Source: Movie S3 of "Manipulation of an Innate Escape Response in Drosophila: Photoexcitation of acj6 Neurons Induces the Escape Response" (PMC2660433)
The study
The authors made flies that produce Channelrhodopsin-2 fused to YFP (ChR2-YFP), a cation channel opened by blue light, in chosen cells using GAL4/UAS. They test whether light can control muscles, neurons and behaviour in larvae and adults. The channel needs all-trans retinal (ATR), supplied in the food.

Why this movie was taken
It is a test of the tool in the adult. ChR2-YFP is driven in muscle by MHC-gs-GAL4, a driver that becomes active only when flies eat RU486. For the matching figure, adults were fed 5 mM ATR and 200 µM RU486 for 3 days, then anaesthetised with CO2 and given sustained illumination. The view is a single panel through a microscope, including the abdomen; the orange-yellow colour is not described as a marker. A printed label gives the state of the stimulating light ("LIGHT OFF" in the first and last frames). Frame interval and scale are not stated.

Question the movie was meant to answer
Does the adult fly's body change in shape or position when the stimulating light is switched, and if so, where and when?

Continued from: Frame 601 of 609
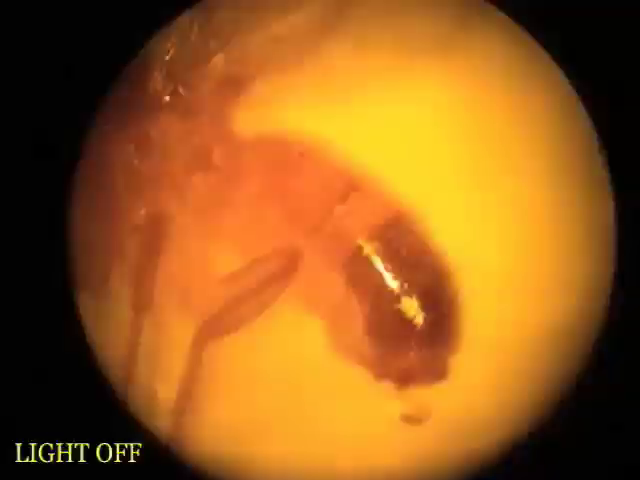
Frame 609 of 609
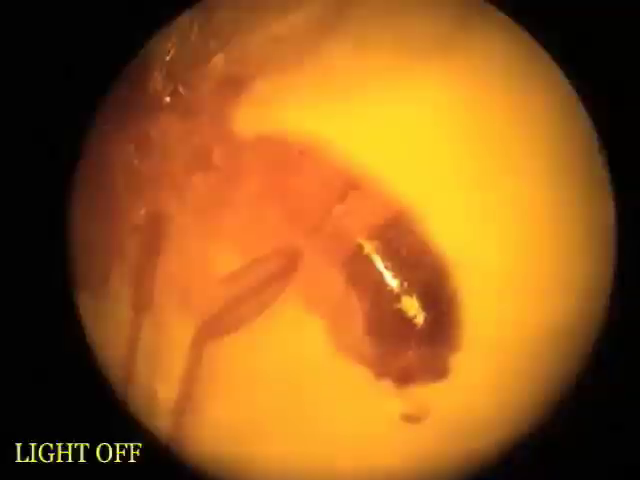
The abdomen stays at rest to the end of the movie. Over these eight light-off frames the two dark tergites remain overlapped, the terminalia stay drawn in, and the wall, thorax and hind leg do not measurably move. Because finer detail is visible here than just before, this stillness is better evidence that the third relaxation has finished, with stretched membrane and cuticle probably back near mechanical balance.

The movie's question therefore has a clear answer: the abdomen curls ventrally and telescopes outward around each of three light-on periods, then largely returns around light-off, while the thorax barely moves and the hind tibia swings slowly outward without coming back. This fits ChR2-YFP depolarising muscle directly, and CO2's known block of glutamate responses in larvae makes a nerve-driven route less likely, though that block is not tested here. The muscles stay responsive, but the resting tip now lies more ventral than at the start, so a slight lasting tension or stretch cannot be excluded. Latencies remain unmeasurable, and excluding heat or vision still needs a no-retinal control.

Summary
Blue light should open ChR2-YFP in muscle, depolarising it without nerve input. The muscles then contract, bending the jointed abdomen and probably squeezing haemolymph backward, so that the joints unfold. The resting abdomen (frame 135) curled ventrally and lengthened by 177–212, then recoiled after light-off (232–260). A second response began by 312, bent steadily through 331–355, held, and reversed at 386–414. A third developed at 474–485, peaked before 545, and relaxed by 599. The first response bent from the start; the second and third began with a brief backward push. In each, the two dark tergites parted to expose pale membrane, then slid back. Relaxation was fast, then slow, as expected of elastic cuticle and membrane recoiling while muscle tension fades.

The three responses were not identical. The base bent about half as far again in the second and third, while the gap opened on the back between the dark tergites shrank from one response to the next. Recovery was large but incomplete: each rest left the tip more ventral and the abdomen more extended, and by the end the tip had regained about seven-tenths of its total excursion.

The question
Yes. The movie clearly shows where shape changes: the abdomen curls ventrally, largely from its base, and telescopes outward, most visibly between the two dark tergites. The thorax stays nearly fixed; the hind tibia swings outward. Frames 135 and 355 show the contrast best, with 485 repeating it and 260 and 609 showing substantial but incomplete return. Timing is answered only partly: three responses accompany three light periods, but movement starts with the ON label twice and about twenty frames after it the third time, and release comes about ten frames after OFF, eight before it, then twelve after. The curl still deepens slightly under OFF in the first and third, so the label, not the muscle, is probably off. The image carries no independent sign of the stimulating light and the interval is unknown. Cause is not established: this fly has no no-retinal control. In the same study's larval muscle movie, with other drivers, a larva without retinal keeps crawling through the light while one with retinal shortens and stops; that favours the channel over heat or vision, but does not test this adult.

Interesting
First, the abdomen rests further ventrally after stimulation (135, 260, 609), and later bends are deeper (212, 355). The shifts are visible; their cause could be residual muscle tension, haemolymph redistribution, stretched membrane, anaesthetic drift or, for the deeper bends, longer light. Equal light periods, longer dark recovery and unstimulated anaesthetised flies would help separate these.

Second, the abdomen lengthens while its muscles are presumably contracting (212, 355). Haemolymph pressure, raised by lateral muscles described as compressors, probably overpowers the dorsal tergite retractors (PMC5702315). I am fairly confident of the lengthening, moderately of the mechanism. Measuring pressure, puncturing the abdomen, or restricting light or expression to particular muscles would test it.

Third, the hind tibia swings outward by roughly 8°, opening the knee, mostly in the first light period, and does not return by 260 or 609. Leg muscles may have responded, with joint friction or opposing muscles holding the new position, but passive loading by the abdomen or the substrate is possible; confidence is moderate to low. Illuminating the leg alone, imaging its ChR2-YFP and comparing flies without retinal would distinguish these.

